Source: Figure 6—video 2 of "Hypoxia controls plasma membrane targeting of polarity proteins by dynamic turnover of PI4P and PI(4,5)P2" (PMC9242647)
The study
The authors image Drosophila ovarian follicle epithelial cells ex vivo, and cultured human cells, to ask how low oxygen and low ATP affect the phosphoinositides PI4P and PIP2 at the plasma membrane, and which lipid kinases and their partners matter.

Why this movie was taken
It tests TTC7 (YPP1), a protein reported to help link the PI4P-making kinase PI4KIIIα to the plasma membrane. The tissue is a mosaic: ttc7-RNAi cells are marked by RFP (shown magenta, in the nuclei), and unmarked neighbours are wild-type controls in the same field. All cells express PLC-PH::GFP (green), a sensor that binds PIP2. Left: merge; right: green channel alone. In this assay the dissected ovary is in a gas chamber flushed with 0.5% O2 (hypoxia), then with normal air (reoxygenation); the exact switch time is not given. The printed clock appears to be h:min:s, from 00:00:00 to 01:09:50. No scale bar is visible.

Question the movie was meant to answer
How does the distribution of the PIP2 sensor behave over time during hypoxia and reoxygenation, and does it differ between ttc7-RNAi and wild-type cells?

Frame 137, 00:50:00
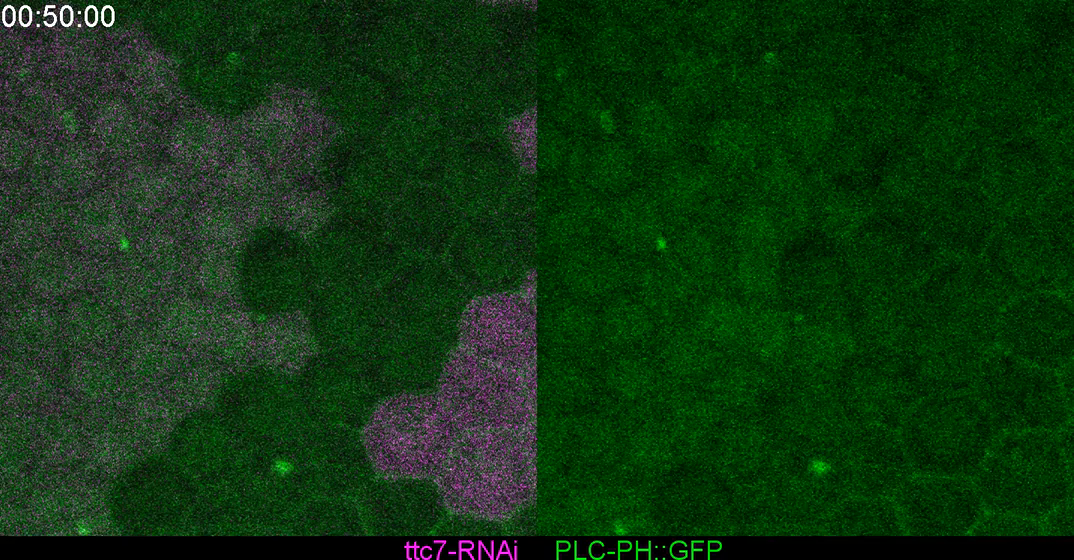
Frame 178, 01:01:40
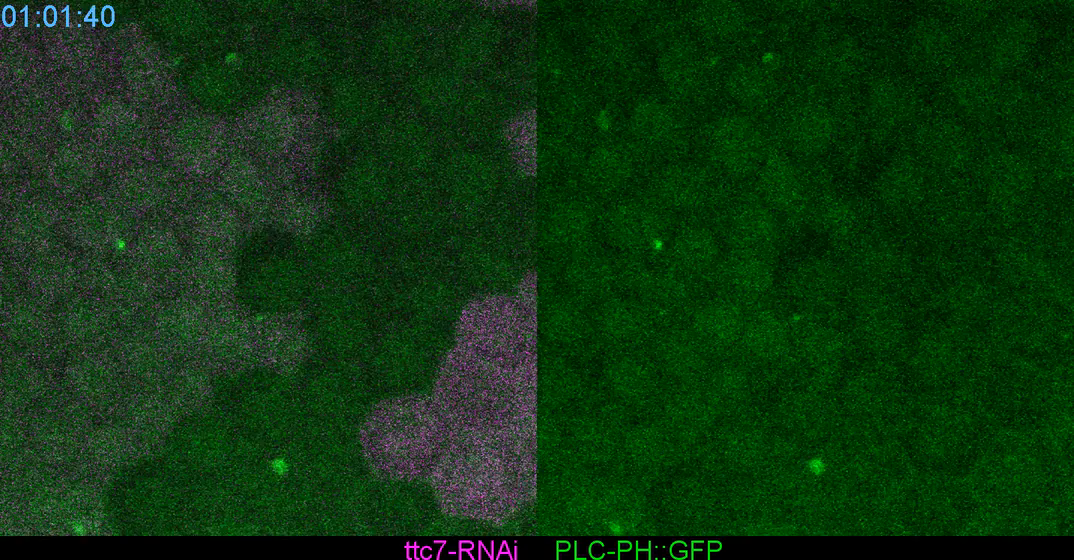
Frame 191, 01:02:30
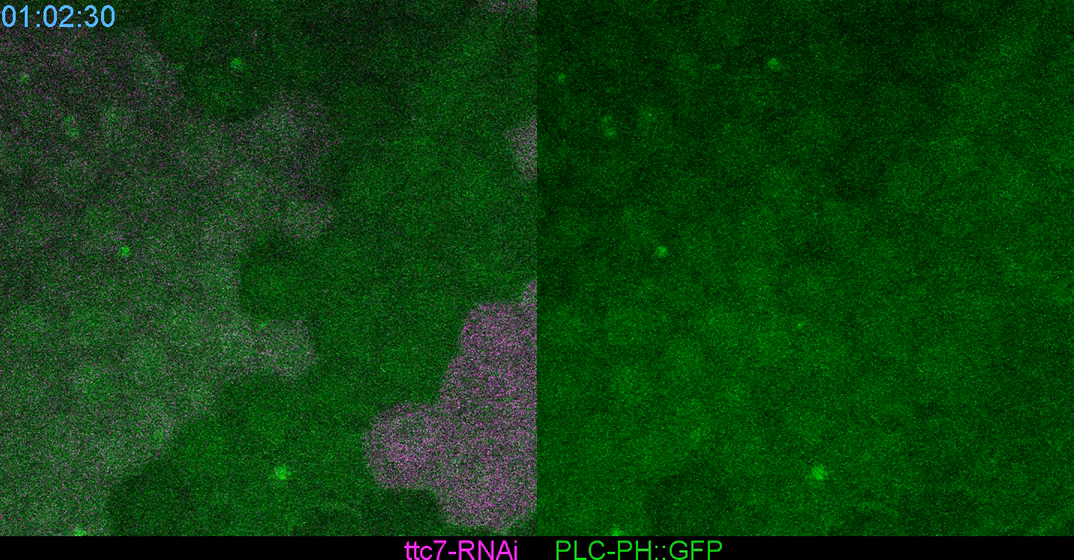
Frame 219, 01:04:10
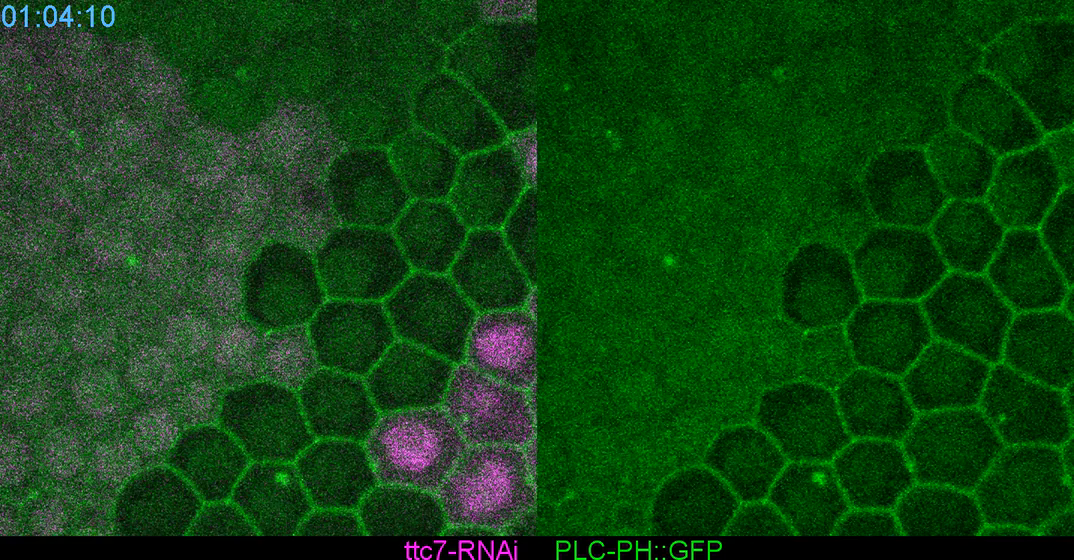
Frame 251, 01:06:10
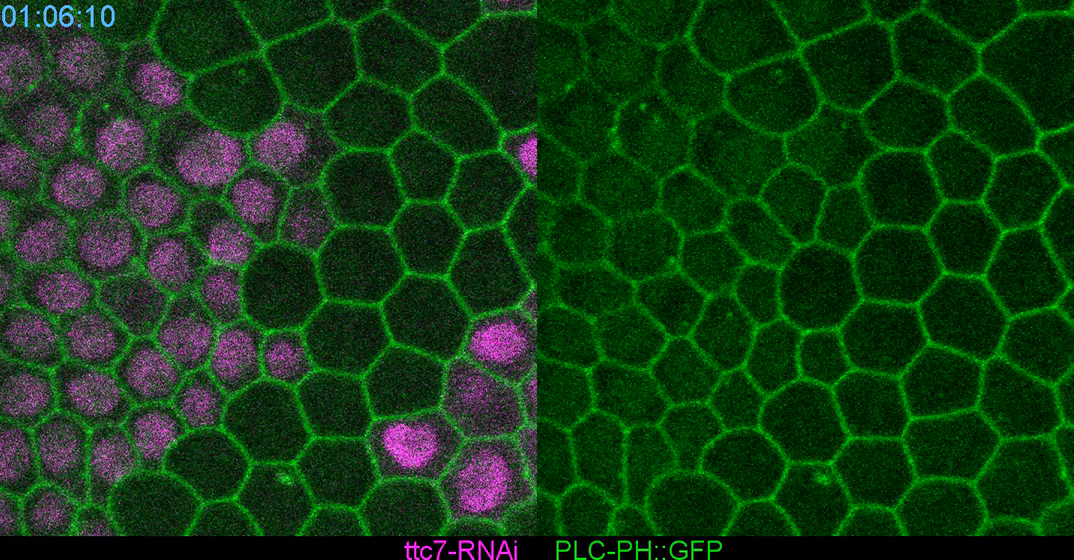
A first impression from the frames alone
Diffuse green signal brightens in a sweep just before membrane PIP2 returns, in both genotypes. Seen: after the clock changes style, diffuse GFP-channel signal rises first at one edge and then farther in, before borders reappear in most cells, while clone RFP does not rise with it. Rebinding to membrane would darken the interior, so this is a separate event. The notes suggest pH. Other candidates are oxidation of flavoproteins, which raises green autofluorescence, completion of GFP chromophores left immature without oxygen, or reversal of a low-oxygen GFP photostate. Chromophore completion is probably too slow to explain all of it. If the cause is oxygen or redox, the assay contains its own map of when each cell is reoxygenated, which would separate region from genotype.

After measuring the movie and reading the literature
Fluorescence brightens in a sweep before PIP2 returns
In one film, when air is let back onto an oxygen-starved fly ovary, the green sensor's glow inside cells brightens by about 40% in a wave crossing the tissue, in normal and ttc7-depleted areas alike, before the sensor returns to cell edges; a clear version was seen in one of five other films, and the cause is untested.

What is missing comes first: no file here contains untagged GFP in follicle cells, GFP-free tissue, a pH-insensitive green protein, an oxygen probe or z-stacks. The cause is therefore untested, and everything below comes from one field plus five other movies.

The sweep is seen. After the clock turns blue, green inside cells stays flat for half a minute, then brightens by about 40% in a front entering along the lower edge and reaching the upper left about 80 s later; 9 of 9 patches step up. Wild-type and ttc7-RNAi areas are both swept (1.44x, 1.36x). Borders have not yet returned, so this is not sensor moving to the membrane.

One part of the first reading fails. Clone RFP does rise, 20-30 s behind green, and flat red in control cells excludes bleed-through; some of the rise may be RFP re-entering nuclei.

Of five other movies, one shows it clearly in both channels (Fig 1 video 1), one weakly (Fig 2 video 2), one brightens diffusely but before the blue clock and without a resolved sweep (Rbo::GFP), and two lack it in green (Fig 1 video 2 and HEK GFP). So it is not general to the assay.

I favour, at about 40%, oxygen-linked recovery of fluorescent-protein brightness. Against it: HEK GFP is flat, as the authors also plot; one follicle movie has no green step; and here green did not dim when hypoxia began. pH could lift GFP but not readily RFP. Flavin is not excluded: the step looks partly additive and two movies lose interior green early in hypoxia, but interiors here end only about 6 units above early hypoxic frames, and nuclei brighten too.

The practical value is a local clock. Border return follows the front by 90 s in wild type and 160 s in the one large clone, and the gap persists in matched front bins. The published delay in ttc7-RNAi cells therefore survives this correction in one movie. The small RNAi group lags only 100 s, a lead from about four cells.

The passages of the paper I read do not mention the brightening, but both PM Index curves in Fig. 6A' dip just after the air line. The nearest paper opened, on flavoprotein fluorescence in hypoxic cortex, already treats green signal as an oxygen map. What is left as new is the sweep before border return and its use as a time zero: a modest methods point.

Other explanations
1. Cytosolic pH recovering from acidosis (about 25%). For: GFP is more acid-sensitive than common RFPs (established knowledge), and green rises first. Against: RFP also rises, so red needs a second cause; a mixture is possible.
2. Flavoprotein re-oxidation adding green autofluorescence (about 20%). For: across this field the step hardly tracks starting brightness (slope 0.89, offset +23), though noise flattens that slope; Rbo::GFP gains an additive haze (+8 to +11 in dim pixels, about 0 at borders) and its interior fell early in hypoxia; interior green also fell early in Fig 2 video 2 (median 35 to 23); mouse cortex flavin signal falls in hypoxia. Against: with the sensor at borders, interiors in frames 22-44 were 21-23 (5th percentile), and 28 at the end in air, a gain of about 6, not 18. This assumes the tissue was already hypoxic in frames 22-44 and the cytosolic sensor share was similar. Nuclei are not spared. Dark-cell comparison was mixed: one rose less than its neighbour (+9 against +17), the other equally (+18).
3. Laser, gain or frame-rate change (under 5% here). It would be simultaneous; the front takes about 80 s. Still live for the Rbo movie.
4. Focus or tilt (about 5%). Cell outlines stay matched, but without z-stacks it is not excluded.
5. Chromophore maturation as main cause (under 5%). Likely too fast at 30-40 s; may add to the higher final level.
Remainder: mixed or unknown.

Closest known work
PMC6125806 (opened; nearest known): confocal 488 nm green flavoprotein fluorescence in mouse cortex falls in hypoxia, with preserved halos near arteries. Same: green signal as a map of oxygen supply. Different: no GFP, steady states, no reoxygenation front.
PMC9242647 (source, passages read): reports delayed membrane return in ttc7-RNAi cells; the brightening is not described in those passages.
PMC4575167 (opened): blue light turns GCaMP red, more so in low oxygen; mCD8-GFP in fly neurons is also converted. Same: light- and oxygen-dependent change in a GFP-family protein. Different: that red product is stable, and control cells here show no red gain.
PMC7570052 (abstract opening only): cytosolic acidification in anoxic plant cells. PMC13034455 (abstract opening only): dark-state photobleaching in mCherry.
Older anaerobic GFP work is recalled from memory and was not found by search, so untested. Left as new: a reoxygenation sweep in this assay preceding border return, which can be used as a local time zero.

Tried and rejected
Uniform settings change: rejected for this movie by the sweep. Green bleed-through into red: rejected by flat red in control cells. Saturation and duplicate frames: checked. Universal hypoxia effect on GFP: not supported by HEK GFP. Pixelwise red half-rise map: confounded by RFP moving into nuclei (r=0.45), replaced by whole-clone averages aligned to the local front, which reduce but do not remove that confound. Rbo::GFP as a membrane-bound test: not decisive, since the rise is additive and precedes the blue clock. My first flavin argument compared start and end of the movie, which is uninformative if both are in air; replaced by the comparison of early hypoxic frames with the end. Per-cell segmentation was not done.

